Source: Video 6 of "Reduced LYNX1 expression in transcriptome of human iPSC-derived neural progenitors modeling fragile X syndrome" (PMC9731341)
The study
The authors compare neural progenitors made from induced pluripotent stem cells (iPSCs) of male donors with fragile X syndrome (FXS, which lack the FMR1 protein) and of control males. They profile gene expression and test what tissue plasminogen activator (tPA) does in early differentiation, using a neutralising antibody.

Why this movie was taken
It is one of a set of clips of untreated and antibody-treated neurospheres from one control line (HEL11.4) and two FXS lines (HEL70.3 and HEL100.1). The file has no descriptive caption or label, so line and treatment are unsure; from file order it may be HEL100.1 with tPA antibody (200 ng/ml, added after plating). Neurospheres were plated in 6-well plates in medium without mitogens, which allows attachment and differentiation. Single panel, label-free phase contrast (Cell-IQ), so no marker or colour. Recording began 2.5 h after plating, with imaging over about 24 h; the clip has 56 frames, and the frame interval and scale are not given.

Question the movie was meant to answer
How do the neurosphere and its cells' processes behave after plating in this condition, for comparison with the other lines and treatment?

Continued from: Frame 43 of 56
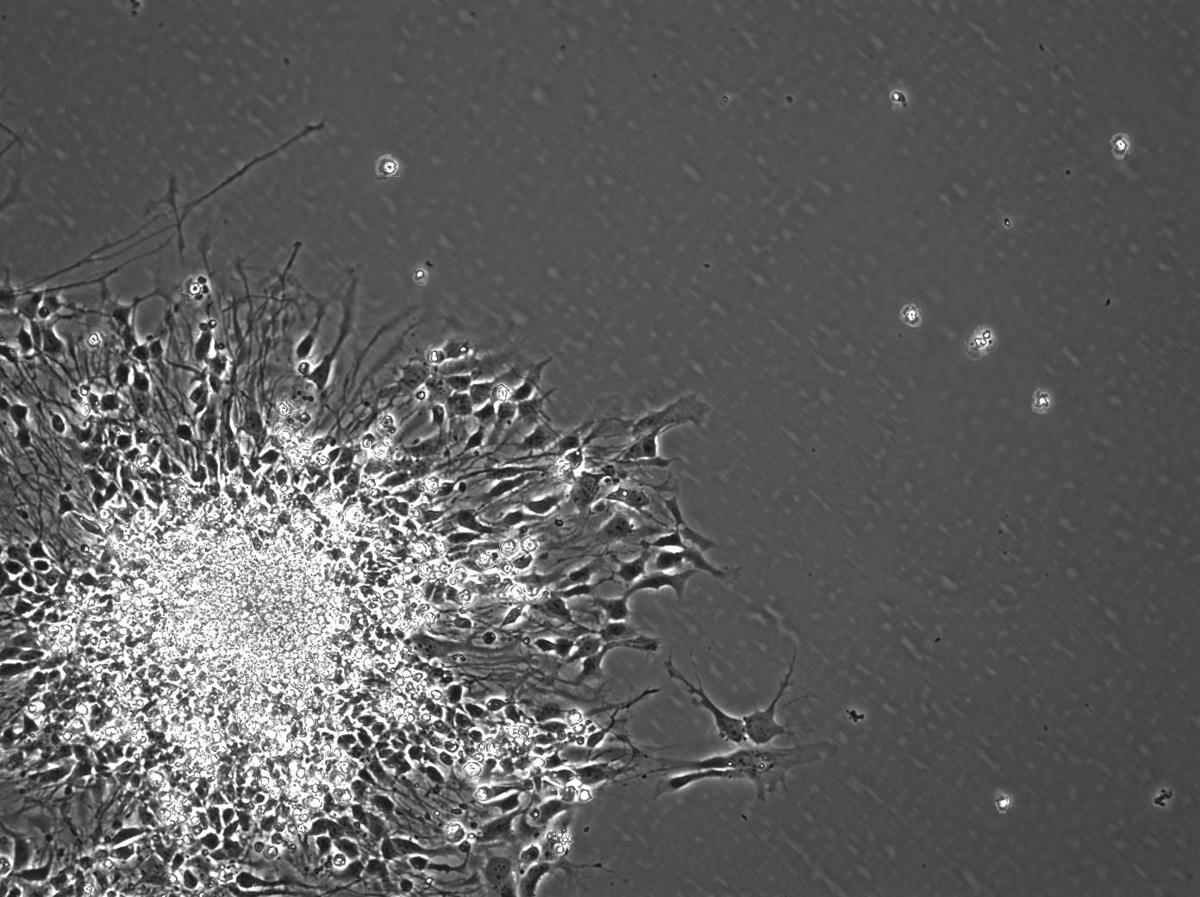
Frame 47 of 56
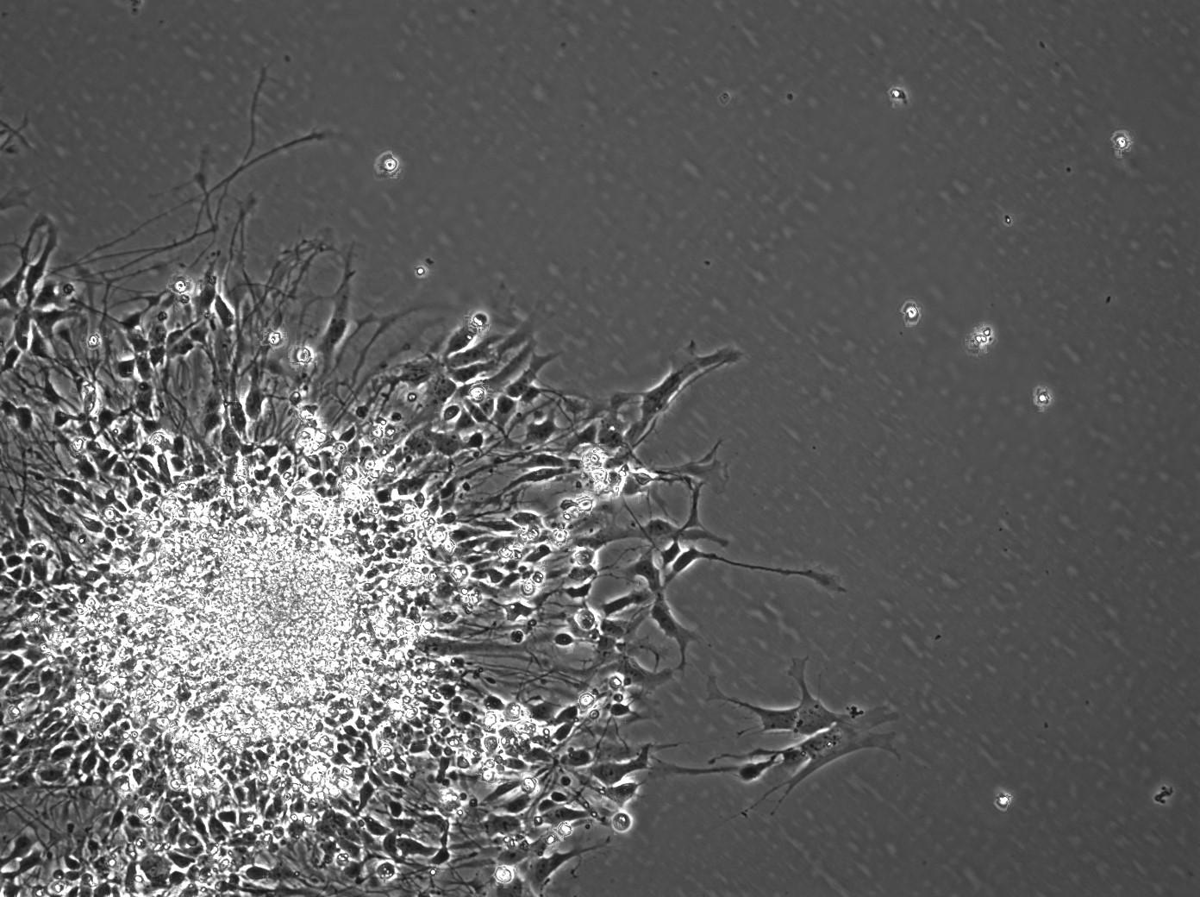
Progenitors at the front are now alternating fast probing with slower body movement. From the middle of the open-side front, one cell shot a long, thin process with an expanded tip onto bare substrate, mostly within two frames; it then only crept forward while the soma stayed near its neighbours. Rapid microtubule and actin extension followed by adhesion at the tip would fit. At the upper lobe, the lead cell stretched into a spindle behind a broad protrusion.

The lower-flank cluster moved farther out as spread cells. Its trailing soma hardly moved at first, then slid outward to join the others, leaving one thin strand to the halo. Such saltatory steps are typical of migrating neurons, which alternate leading-process extension with movement of the cell body (PMC7490296), though this cell's identity is unknown.

At the upper rim, the long process drew back slightly and then regained its length, while a short spur on its shaft grew into a second, diverging tip. The spur favours branching over a neurite that followed it; either is compatible with a neuronal identity but does not prove it.

Among the upper processes, two elongated cells lay side by side, then one was replaced by a bright, rounded cell. More rounded cells have gathered inside the upper lobe; dying, dividing and loosely attached cells cannot be told apart. The core remains thick.

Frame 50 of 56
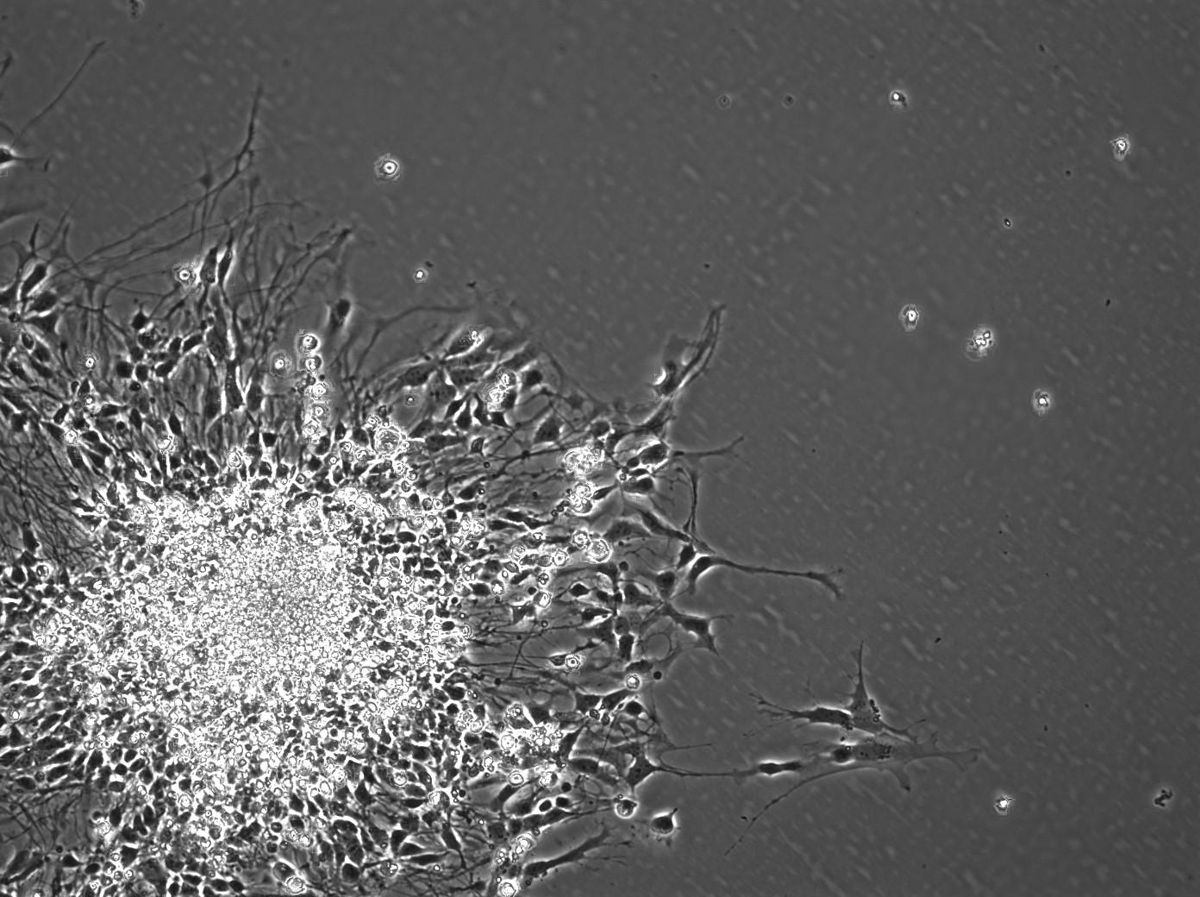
The core is beginning to spread as well as feed the halo: toward the gap on the open side, closely packed bodies now cover ground that held mainly processes, although the centre stays thick. Probably cell-cell adhesions are loosening as basal cells are drawn outward.

Farther out, long processes are tested, then kept or dropped. At the upper rim, both diverging tips lengthened and then shortened; the older one was then gone within a frame, while the newer branch survived, shorter and apparently thicker. This could be competition between branches, or the lost one swinging in to bundle with its partner. The open-side cell's long process stalled and its tip forked, then drew back slightly as the soma edged forward. The upper lobe's lead cell turned its front and spread, then its soma became compact behind a small lamella, beside a thin process that stayed stretched ahead; weakened adhesion with contraction would fit.

On the lower flank, the leading cell sent a long process outward, but the trailing soma stayed stretched between the cluster and a halo cell, suggesting their link carries tension. Rounded cells now line up radially among the upper processes; their fate is unclear.

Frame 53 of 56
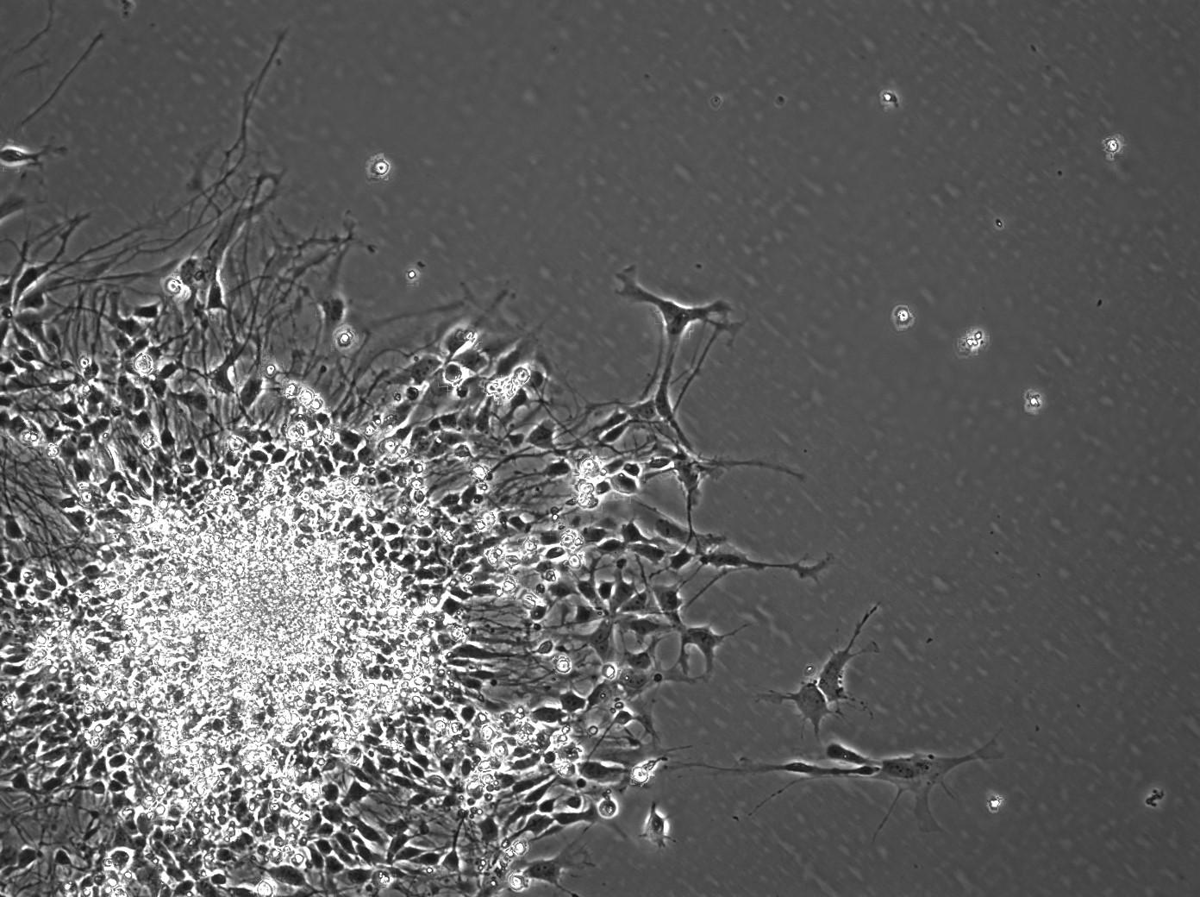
Progenitors at the front are now steering and reshuffling their contacts. The upper lobe's lead cell, recently compact, pushed out a forked front; within the next frame its soma jumped outward into the fork, and two broad lamellae now pull in opposite directions. Stalks, including processes of the cells behind, still reach up to it; competing adhesion sites probably share its traction until one wins.

On the lower flank, the cluster opened up. One pair drew in its long side processes and separated, while the others stayed strung along the tense link, whose halo cell has become compact and bright, perhaps through pulling or weakened adhesion.

At the upper rim, the surviving branch, which had drawn back, grew outward again past its earlier reach, so a retraction here is not a final stop. Elongated bodies are entering the base of the open-side gap parallel to its processes, supporting guided migration.

Behind the front, several wedge-shaped cells now radiate from a common point. This resembles a neural rosette, but without polarity or junction markers it may be only shared contact.

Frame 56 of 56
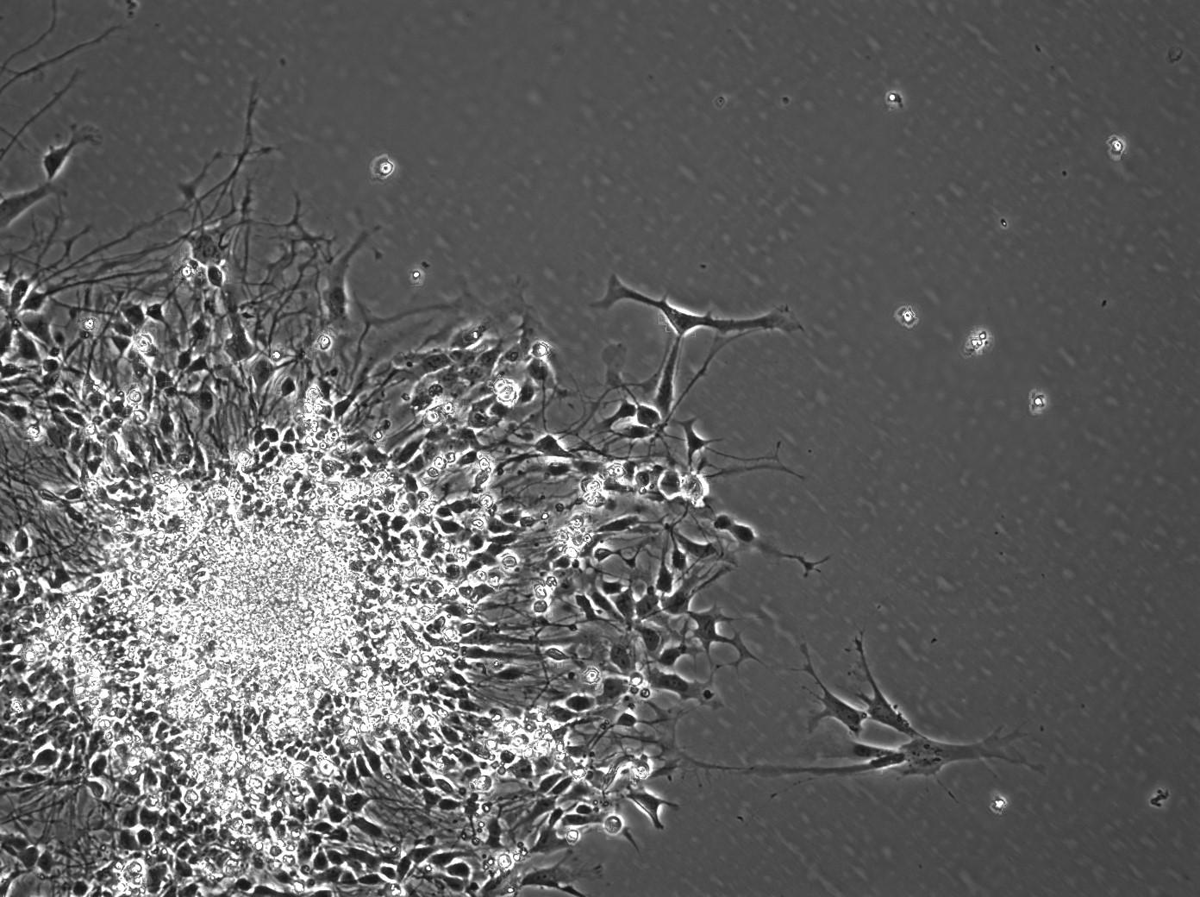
Progenitors are still remodelling contacts as recording ends, and outward movement is only partly one-way. On the lower flank, the separated pair elongated and rejoined the cluster within about two frames, so these cells can detach and reattach, perhaps through cadherin contacts. The strand to the halo persists. A compact cell near its base rounded fully, then re-spread, again showing that rounding need not mean death.

The upper lobe's lead cell lengthened both arms, one much more, while its soma stayed at the fork, so neither adhesion site has won. At the upper rim, the long process drew back steadily while a new side branch formed on its shaft. On the open side, cells next to the leader rounded up and brightened within a frame, and a strand joining them to its group was lost. The leader's soma then lay displaced and compact beside a second dark body, behind a thinned process; released tension, a follower catching up or a late division would all fit.

The rosette-like array gained cells and still converges on one point, though less clearly in the last frame; about two hours of persistence exceeds a chance touch but does not show a true rosette. The core remains thick, so spreading is incomplete; this clip alone cannot attribute any of this behaviour to tPA blockade or FMR1 loss.

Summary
Human neural progenitors plated without mitogens turn a cohesive neurosphere into a migrating halo: rim cells probably grip the substrate and protrude, then their bodies follow while neighbours share traction. Times assume 56 evenly spaced frames over 24 h, starting 2.5 h after plating. At 2.5 h (frame 1), the sphere was attached, with short radial cells and thin lamellae. By about 11–12 h (frame 22), cell bodies lay several deep around the core and advanced in lobes toward open substrate, while fine processes dominated the upper rim. By about 19 h (frame 39), the lobes had broadened into one front and leaders built broad lamellae. By about 22–23 h (frame 47), a lower-flank cluster lay well beyond the halo, joined by a thin strand, and long processes probed ahead. At about 26.5 h (frame 56), the lead cell was pulled between two arms and some processes had retracted. Many protrusions failed throughout, and the thick core was never exhausted.

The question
The movie answers the question partly. This neurosphere attaches early, extends processes radially, and releases cells continuously but unevenly. Frames 1 and 22 show protrusion preceding emigration; frames 39 and 47 show collective advance and separation of a cluster; frames 47 and 56 show long processes extending and then being remodelled. Cells also entered from below the field early on, so the lower flank may not be purely this sphere's outgrowth. The preceding clip, possibly the same line untreated, looks different: its sphere, also joined by a neighbour from below, sent out many long, thin, persistent processes while most bodies stayed near the core. Its connected outgrowth area rose about threefold, against about fivefold here. With one sphere each, both cut off by the field edge, identities inferred from file order, and no scale or markers, that contrast is only a lead. Nothing here can be credited to tPA blockade or FMR1 loss.

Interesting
1. The core's summit shifts toward the open side by about a quarter of the core's starting width, after correction for field drift (frames 1, 22, 39, 56). The core's opposite edge did not retreat, so asymmetric flattening is likelier than streams towing the whole sphere. Laser-cutting one stream would test this.

2. The same sphere shows two outgrowth styles: fine, branching processes at the upper rim, and broad, flat migrating cells on the open side and lower flank (frames 39, 47, 56). These may be young neurons versus glia-like progenitors, local substrate effects or, on the lower flank, cells of another origin. Staining for TUJ1, doublecortin, nestin and BLBP after imaging would help, as would an isolated sphere.

3. Lower-flank cells separated and rejoined once while keeping a strand to the halo (frames 51–56). This suggests adjustable adhesion under tension; the mechanism is a guess. N-cadherin blocking and strand ablation to measure recoil would test it.

4. A front cell's process captured a round body and drew it back to the soma in about two frames (frames 30–33), as actin flow moves beads bound to fibroblast lamellipodia (PMC5299216). Coated beads with actin or myosin inhibitors would test whether tPA blockade changes this flow.

